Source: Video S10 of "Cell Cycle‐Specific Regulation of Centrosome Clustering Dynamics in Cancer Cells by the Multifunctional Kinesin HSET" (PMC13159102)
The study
The authors ask what HSET, a motor that moves toward microtubule minus ends, does to centrosome material in human cells. They use live and fixed cell imaging, purified proteins on microtubules, and simulations.

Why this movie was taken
It is one of three conditions compared (CDK5RAP2 alone; with HSET; with HSET plus rapamycin). A single U2OS cell overexpresses the centrosome protein CDK5RAP2, tagged with mNeonGreen and FKBP (green), which forms bright puncta in the cytoplasm. It also expresses mCherry-FRB-HSET, which is not visible in the frames checked. Rapamycin (100 nM) links FKBP to FRB, forcing the two proteins together. There was no cold treatment. Spinning-disk confocal z-stacks were reconstructed and puncta tracked in Imaris. Coloured lines are tracks, coded by time from violet (early) to red (late). Single panel; scale bar 5 µm. The printed clock runs from 0:00 to 87:02, probably minutes:seconds. The nucleus and microtubules are not labelled.

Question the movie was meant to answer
How do the CDK5RAP2 puncta behave over time, in position, number and movement, when CDK5RAP2 is coupled to HSET?

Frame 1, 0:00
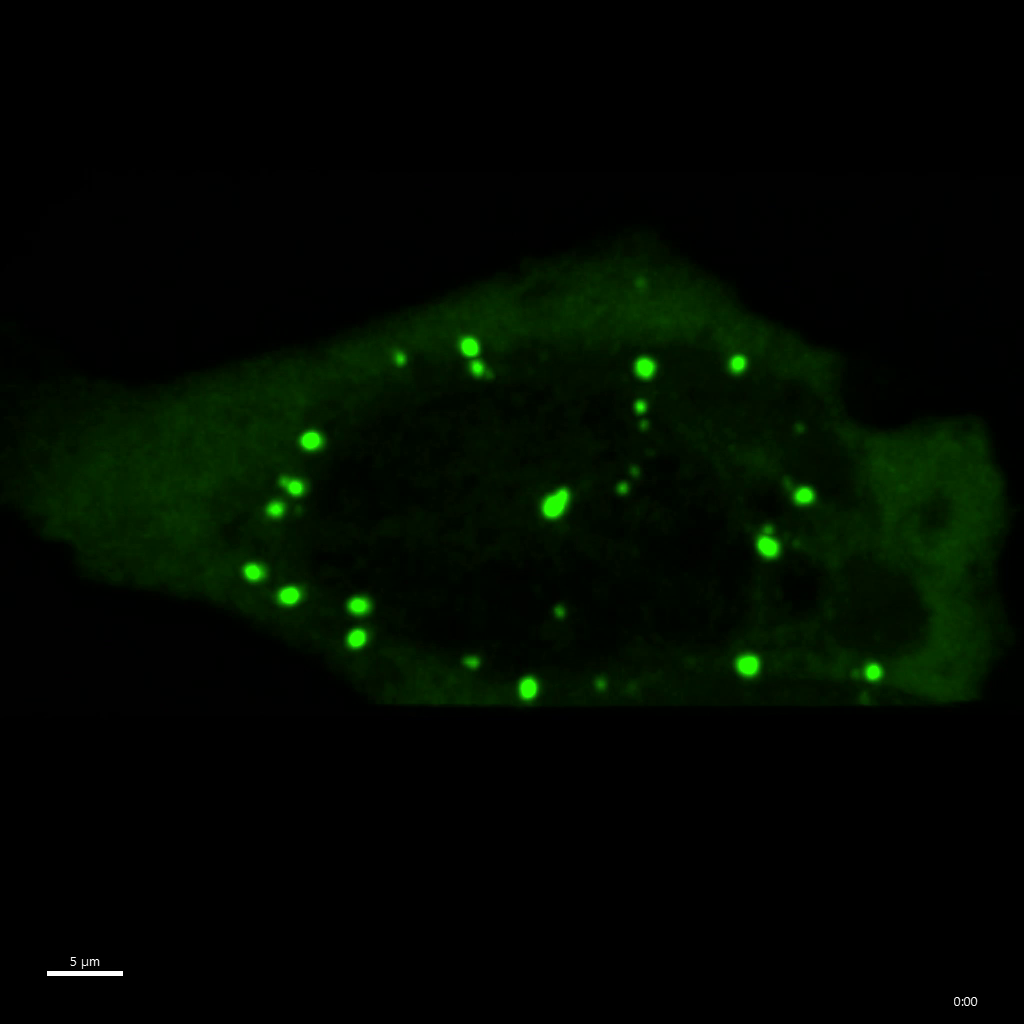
This interphase-looking U2OS cell holds its excess CDK5RAP2 in about two dozen separate assemblies, alongside a dilute soluble pool. CDK5RAP2 normally sits in the pericentriolar material, where it helps recruit and activate γ-tubulin ring complexes that nucleate microtubules and cap their minus ends. When overexpressed, it can form assemblies away from the centrosome, and these may act as extra microtubule-organizing sites. HSET, a kinesin-14, walks toward minus ends and crosslinks microtubules; in cancer cells it helps cluster extra centrosomes.

Rapamycin bridges FKBP to FRB, so each punctum should carry many HSET motors. If those motors engage microtubules growing from neighbouring puncta, the puncta should draw together and perhaps merge; on a single centrosomal array, they should converge on the centrosome.

For now the material is dispersed. Most puncta, from faint specks to bodies over 1 µm across, ring a large region depleted of soluble CDK5RAP2, probably the nucleus. One bright, elongated body projects over that region and could be the centrosome or two puncta in contact. Several others already sit in close pairs or short rows, so some association may precede this frame. No tracks exist yet, and one frame cannot show whether HSET is pulling.

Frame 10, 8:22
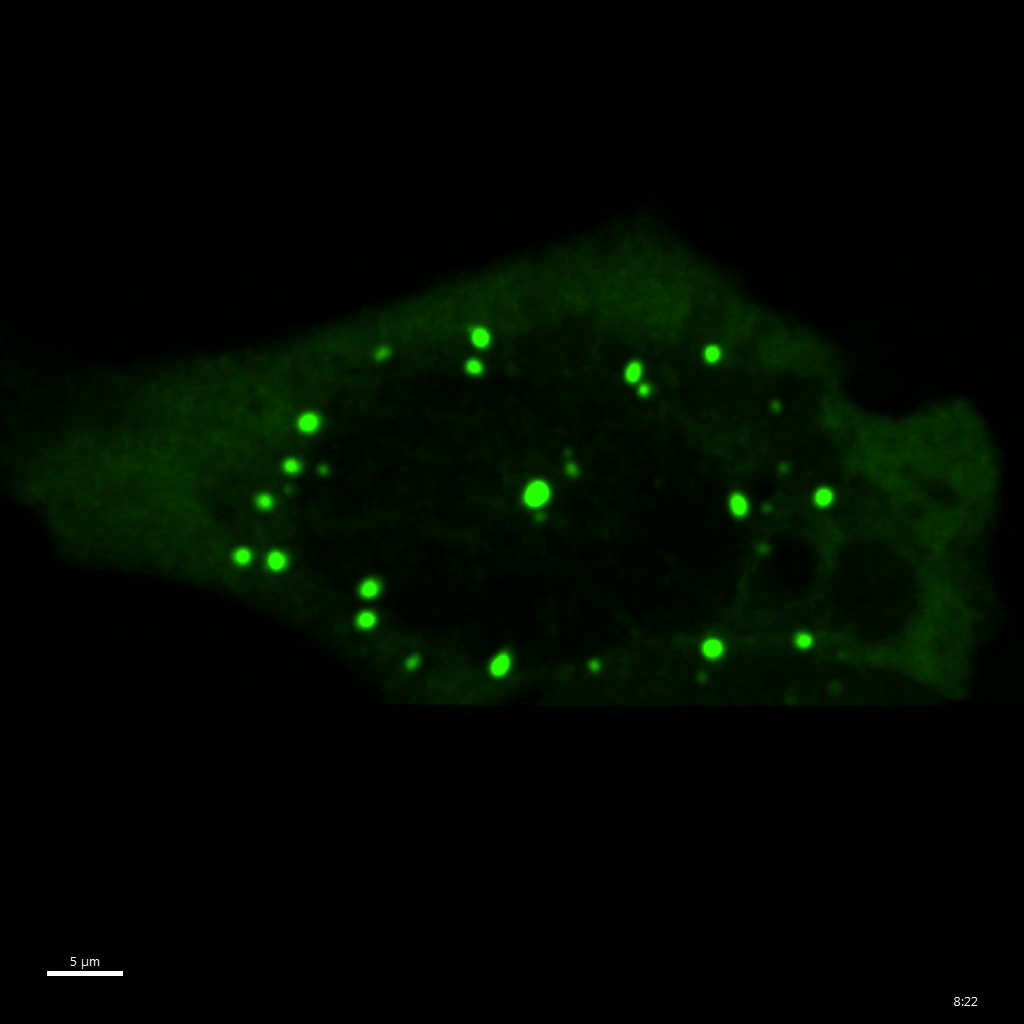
The CDK5RAP2 assemblies are beginning to gather, mostly locally and around the large body over the probable nucleus. That body rounds from a lobed shape into a compact one, favouring two puncta coalescing, although rotation in depth could look similar. Small puncta approach it from different sides: a faint one from below probably closes from about 7 to 1.5 µm, partly in a quick run, while several from above come within about 3 µm and crowd together. This hub may be the centrosome or simply the strongest microtubule-organizing assembly.

HSET on the puncta could pull them along microtubules toward minus ends anchored there; dynein could do the same, and microtubules are unseen. Elsewhere, a small punctum narrows its gap to a larger neighbour at the upper nuclear edge from about 2.6 to 1.6 µm, and one near the lower-right edge makes a run of nearly 5 µm inward.

Convergence is not uniform: a small punctum slides about 4 µm along the lower edge away from the hub, one close pair widens slightly, and most large peripheral puncta remain separate, perhaps because of drag or competing microtubule attachments.

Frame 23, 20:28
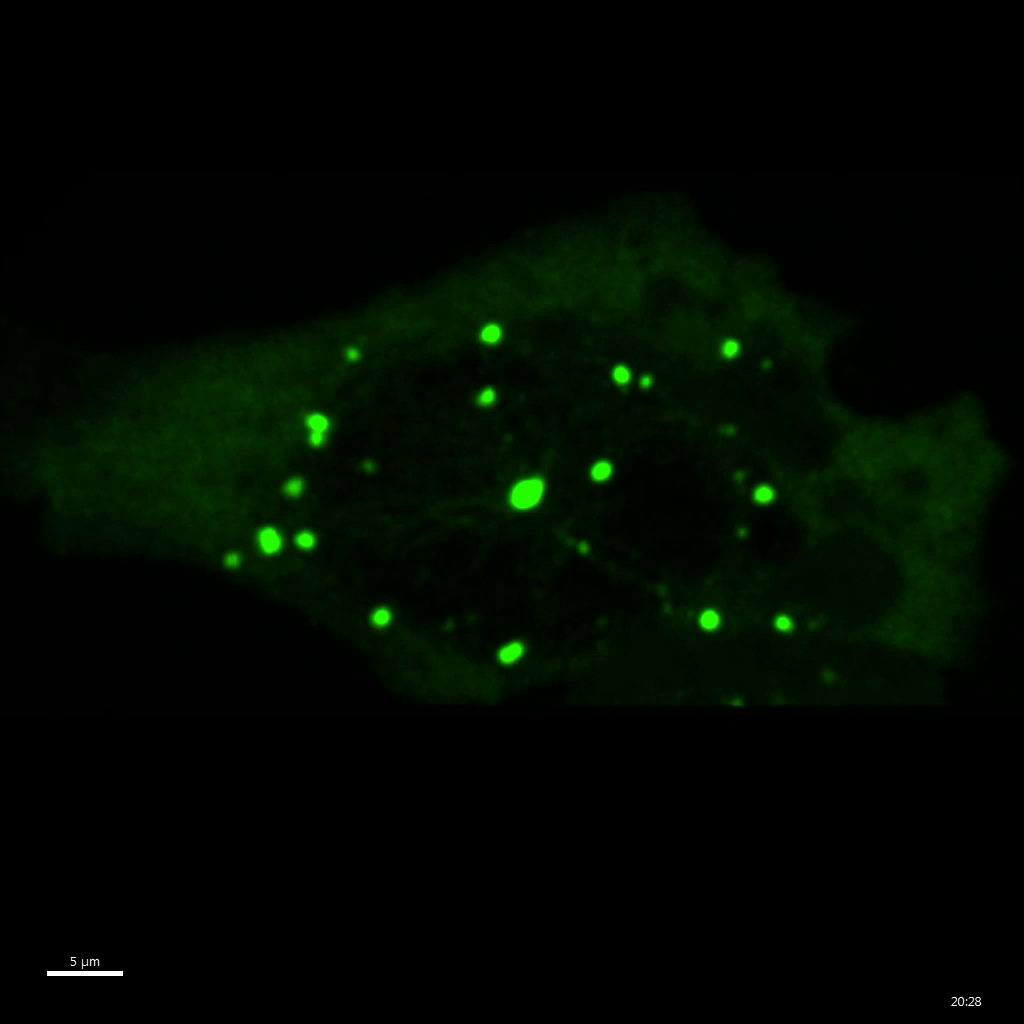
The CDK5RAP2 assemblies are now gathering by directed transport onto at least two centres. The body over the probable nucleus takes up the small puncta above it, stretching toward them and swelling. A large punctum closes steadily on it from about 13 to 5 µm, at under 1 µm/min, far too straight for diffusion. Faint threads now radiate from this body, and a small punctum travels inward along one. CDK5RAP2 is probably decorating microtubules, either directly, since its N-terminal region binds them in vitro (PMC4802056), or through linked HSET; either way this strengthens the case for a microtubule-organizing hub with minus ends at its core. The slow pace suits many motors hauling a heavy load, but doesn't exclude dynein.

On the left, two puncta meet and overlap until their boundary is no longer resolved, another pair comes into contact, and a small punctum runs about 14 µm along the cell edge toward the overlapping pair, away from the central hub. Local asters may therefore compete: one close pair splits as its upper member joins the left group, while another widens as its inner member heads for the hub.

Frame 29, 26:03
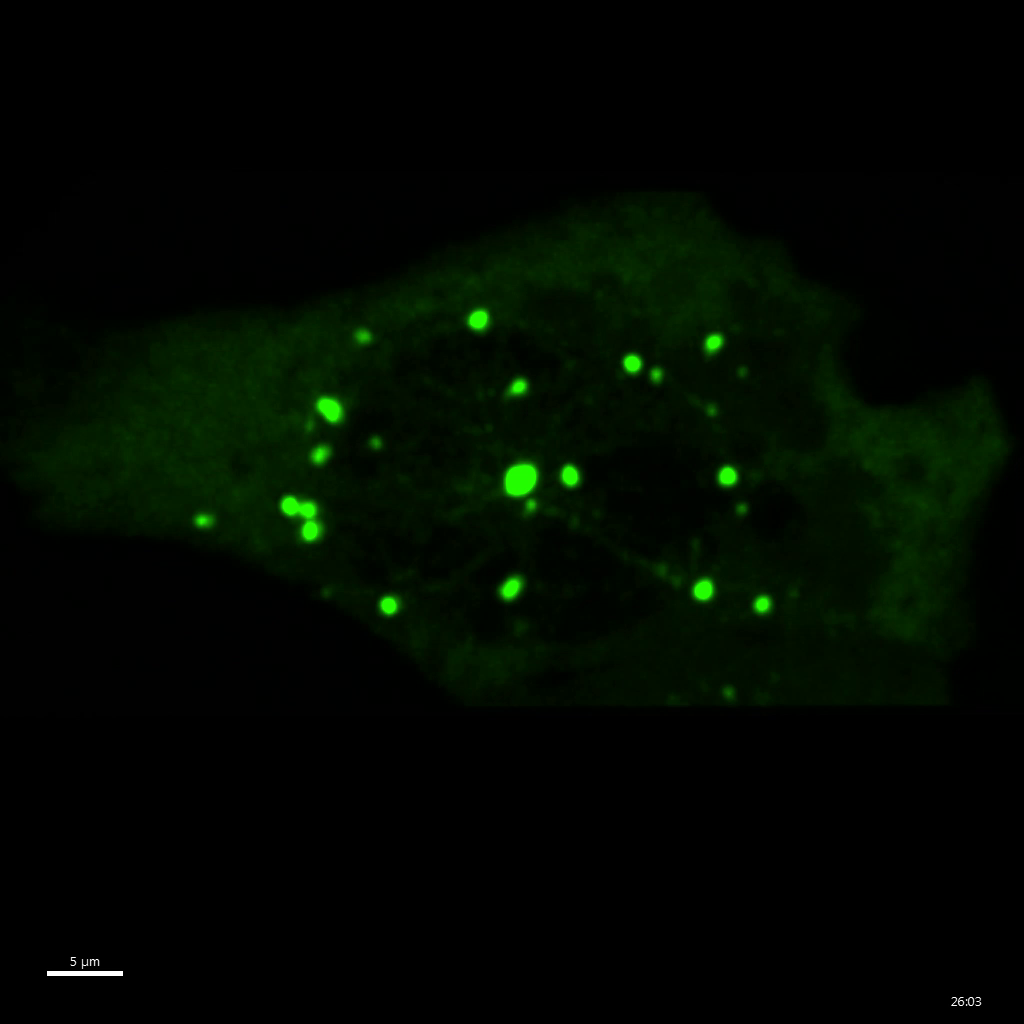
The body over the probable nucleus now behaves as the main collecting centre, drawing CDK5RAP2 assemblies from several directions. The large punctum beside it closes from about 5 to 3.3 µm, and a small one moves in along a thread from 5 to 2 µm. A large lower punctum travels from about 10.5 to 7 µm (roughly 0.6 µm/min), yet its long axis never lines up with the hub, so it is not simply being stretched along its path. The threads are clearer, one reaching toward the large lower-right punctum, so CDK5RAP2 probably coats microtubules linking hub and cargo. Minus-end pulling by HSET fits, with dynein still possible.

On the left, the overlapping lower pair resolves into separate lobes that, with a newcomer, rearrange into a touching trio, so contact comes well before any coalescence; the upper pair overlaps into one elongated outline. The small edge punctum nears this trio, then runs about 3.5 µm outward in two minutes, suggesting a lost attachment or an opposing motor. Two upper puncta make no net approach.

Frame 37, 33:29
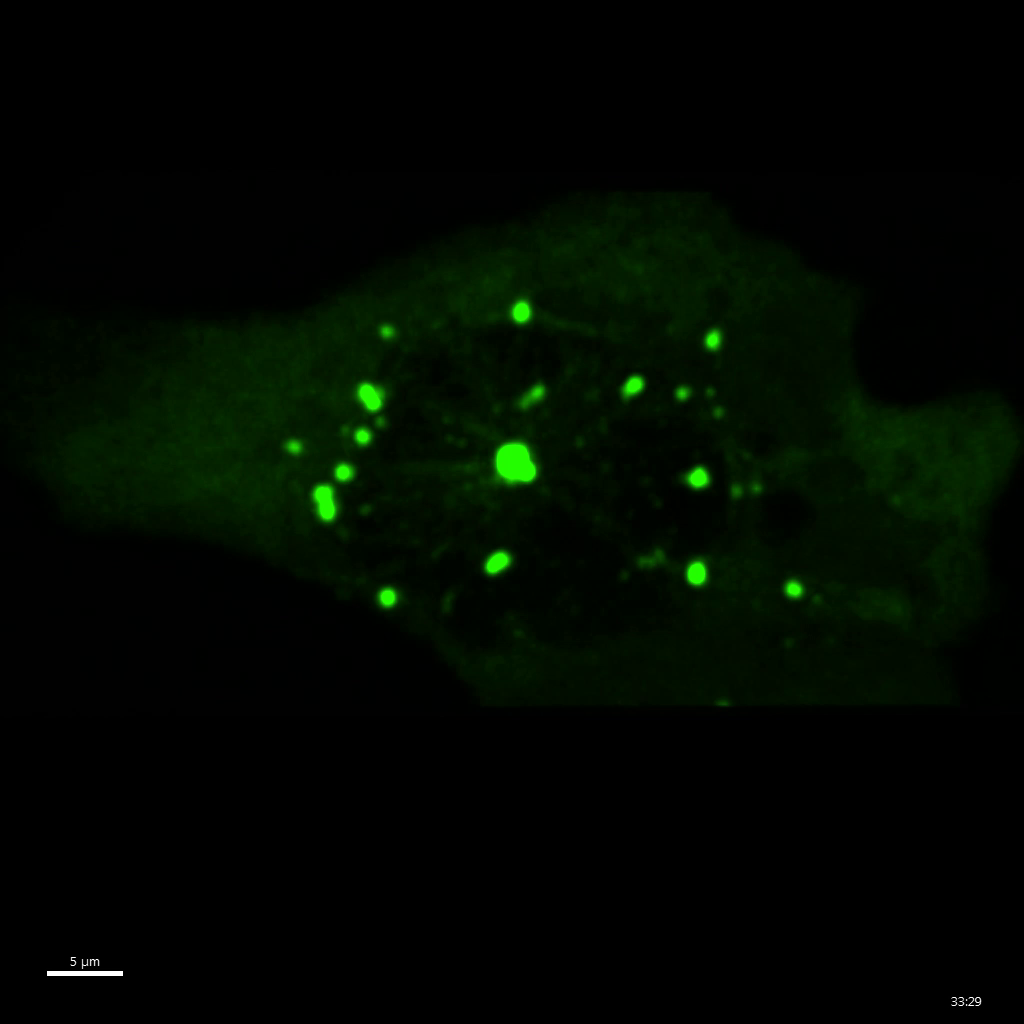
The main centre is now capturing its neighbour while pulling harder on the left side of the cell. The adjacent CDK5RAP2 assembly closes from 3.3 to about 2 µm, then joins the hub by 32:34; it remains a distinct lobe, so docking precedes any full coalescence, as expected for a viscous or gel-like material. The small punctum below disappears into the hub too.

The left assemblies each move about 2–3 µm closer. Their trio reorganises: two members form a doublet, while the third separates and advances toward the hub near a fan of threads, suggesting the hub's array is outcompeting local attachments. The small edge punctum reverses its outward run, travelling inward at about 1.6 µm/min. Minus-end pulling by HSET fits, though cell-margin movement may contribute.

Two upper puncta stretch along the hub's direction as they approach, consistent with traction. The lower punctum moves about 2 µm but gains little (7.2 to 6.7 µm) because the hub shifts the same way; the far lower-right one moves away, so capture remains selective.

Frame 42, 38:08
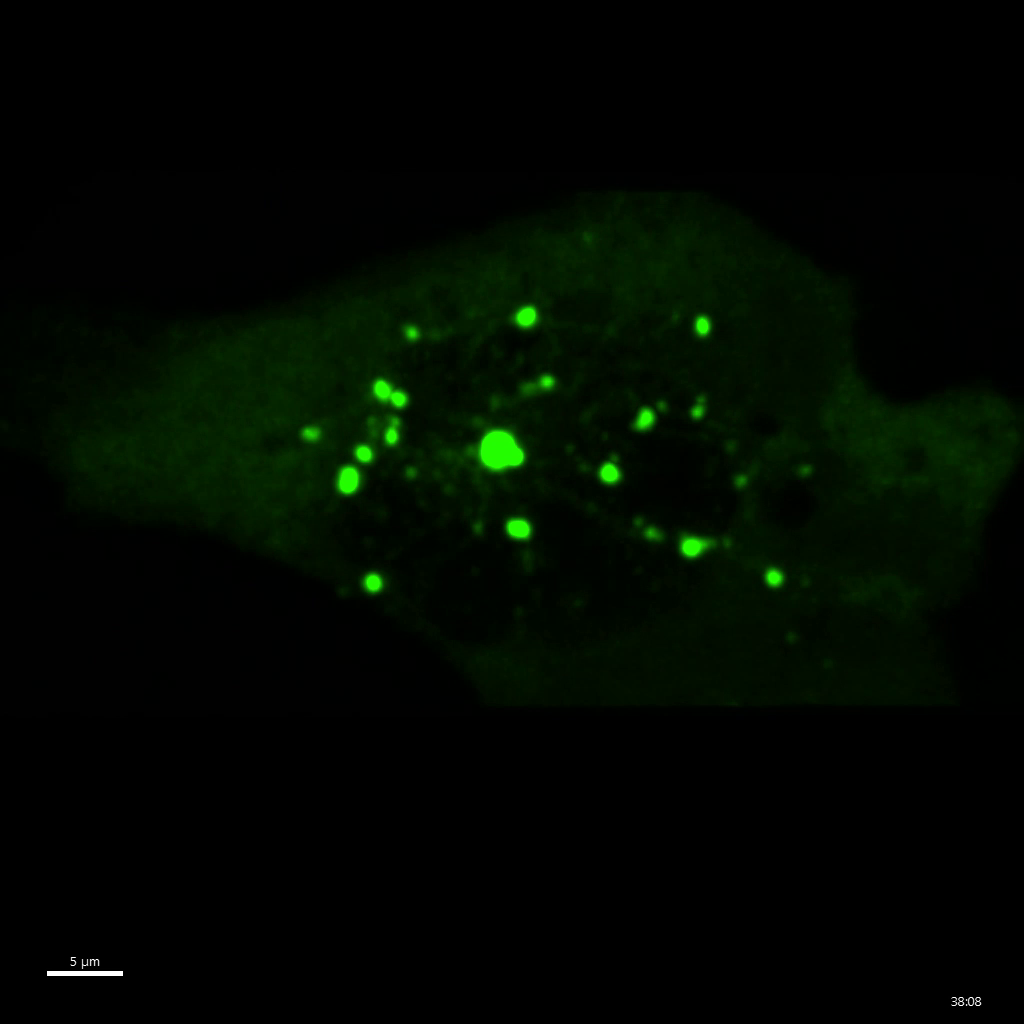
The central hub keeps gathering CDK5RAP2 assemblies, and its strongest new pull is on the opposite side. A large right-hand punctum closes from about 12 to 7.4 µm, fastest mid-interval at roughly 1.5 µm/min, then slows. That sustained run fits motor transport along a newly engaged microtubule track, by linked HSET or dynein. The left group also advances 2–3 µm, while the hub shifts about 1 µm toward it, perhaps because traction acts on both ends, though cell drift could contribute.

Fusion lags contact. The left doublet loosens, rejoins and compacts into one smooth oval, whereas the docked lobe on the hub remains distinct. The upper-left pair, whose outline had looked single, resolves into two puncta, so it was only touching.

The lower punctum resumes its approach (6.7 to 5.3 µm) with its long axis still well off the hub's direction, so its shape is a poor guide to pulling direction. The nearest upper punctum retreats about 1 µm, trailing material hubward, and the lower-right ones gain little on the hub, so competing attachments probably persist.

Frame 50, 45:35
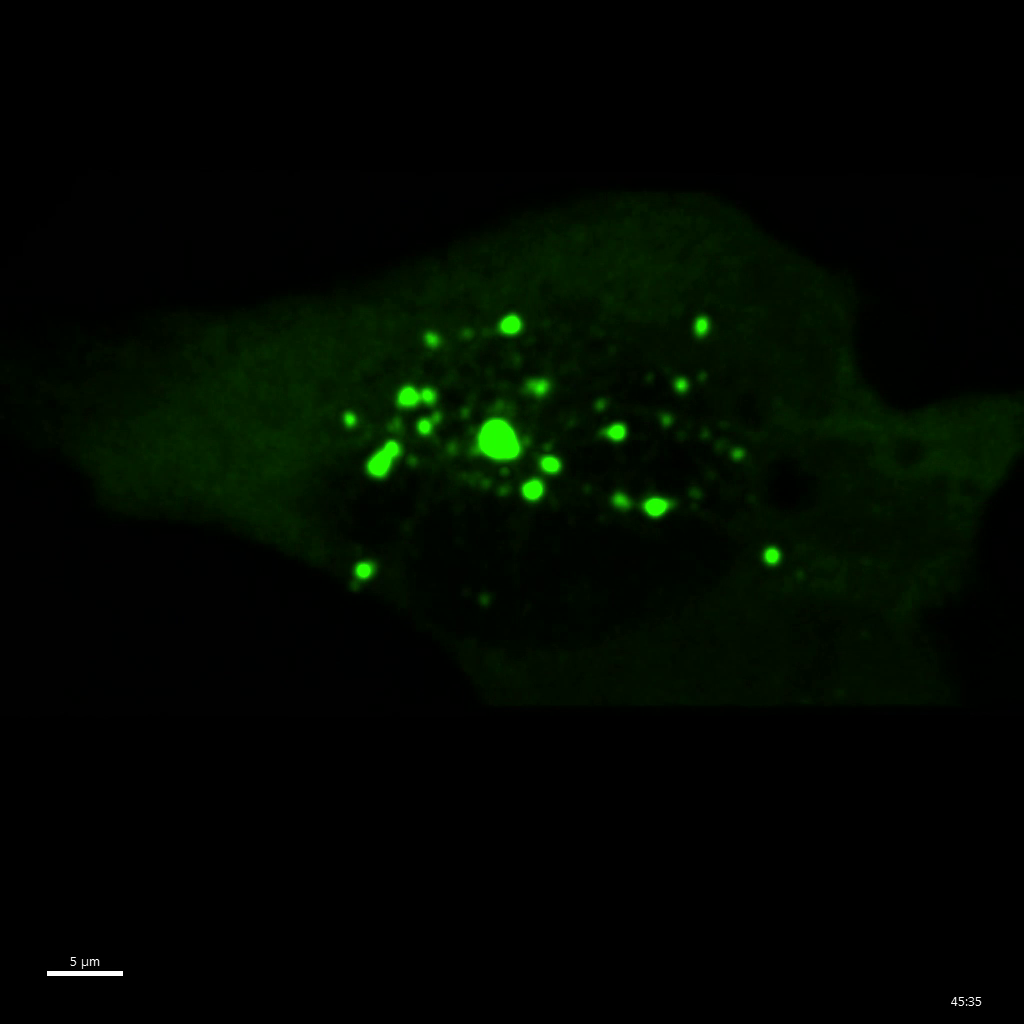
The CDK5RAP2 assemblies now converge on the hub from most sides, as if much of the array were contracting around it. Several on opposite sides lose about a fifth of their distance (lower-right 14 to 11 µm, right 10 to 8, left doublet 10 to 8). Minus-end pulling by linked HSET on shared microtubules could do this, with dynein still possible; the left cell margin also moves inward, so some of that side's advance may be cell-shape change.

The large right-hand punctum barely advances until about 42 min, then runs from 7 to 4 µm at nearly 1 µm/min, suggesting renewed engagement. The lower punctum closes from 5.4 to 4 µm, leaving the two only 2 µm apart.

The hub's docked lobe blends into a smooth teardrop, consistent with slow coalescence over roughly 10 minutes, although saturation could hide a boundary. The smooth left oval and its small neighbour touch by 42 min but remain bilobed. The lower-left, far-right and upper-right puncta gain little, so some stay weakly coupled or held elsewhere.

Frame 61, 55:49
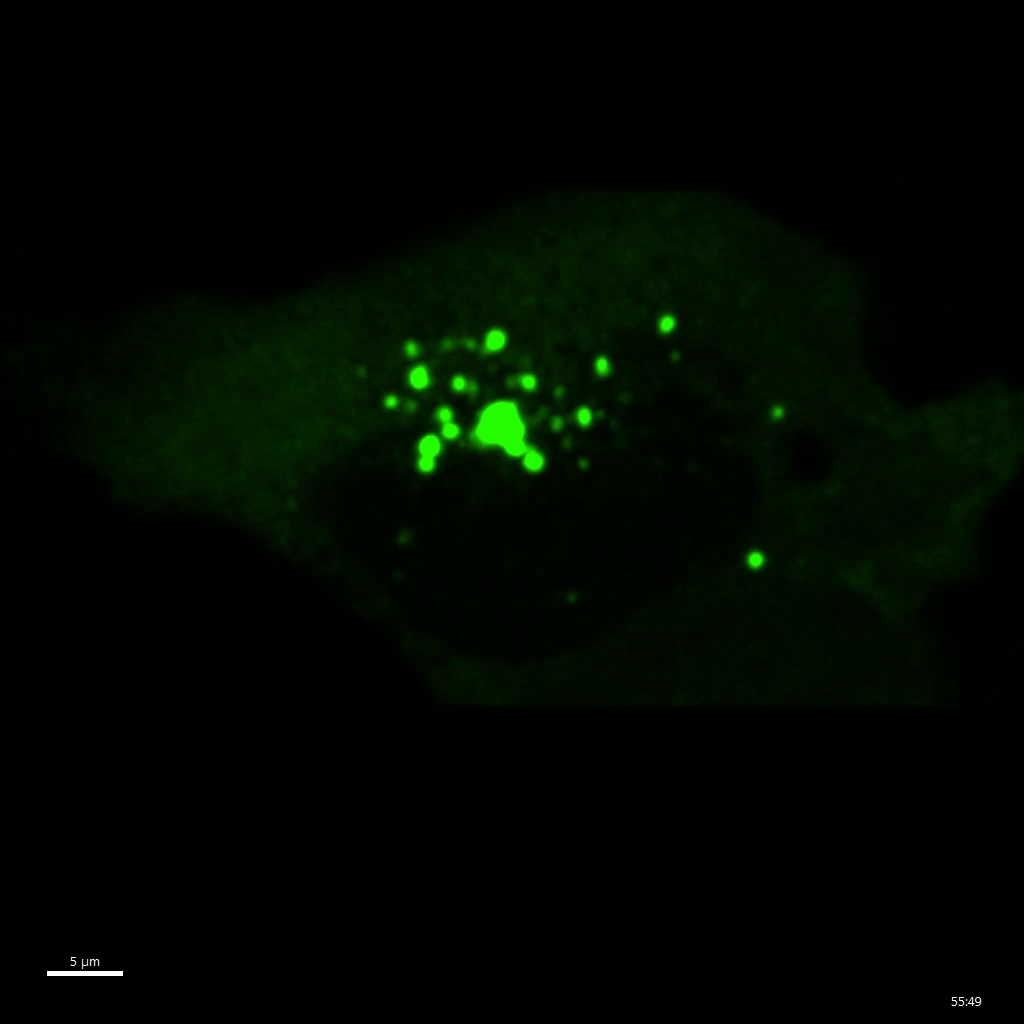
The CDK5RAP2 assemblies are now being collected almost wholesale into one juxtanuclear cluster, and the hub grows by docking large cargoes in sequence. The right-hand punctum docks by about 49 min and the lower one by 52 min. Over the same minutes the large lower-right punctum runs from 11 to 3 µm, quickest early on and slowing as it nears the hub (roughly 0.8 µm/min overall), and comes up against the resulting tail. The docked lobes are only partly smoothed, so transport outpaces coalescence.

The lower-left punctum, weakly coupled until now, travels about 8 µm and joins the left oval, itself smoothed since 47 min; perhaps it has only now engaged a microtubule. Upper-right puncta advance too, so traction reaches far, consistent with HSET or dynein on a shared array.

The upper-left pair splits as its smaller member moves hubward. The far-right punctum still gains little, and a small one beside it drifts outward with the neighbouring void, suggesting cytoplasmic movement. The hub now sits at the probable nucleus's upper rim rather than over it.

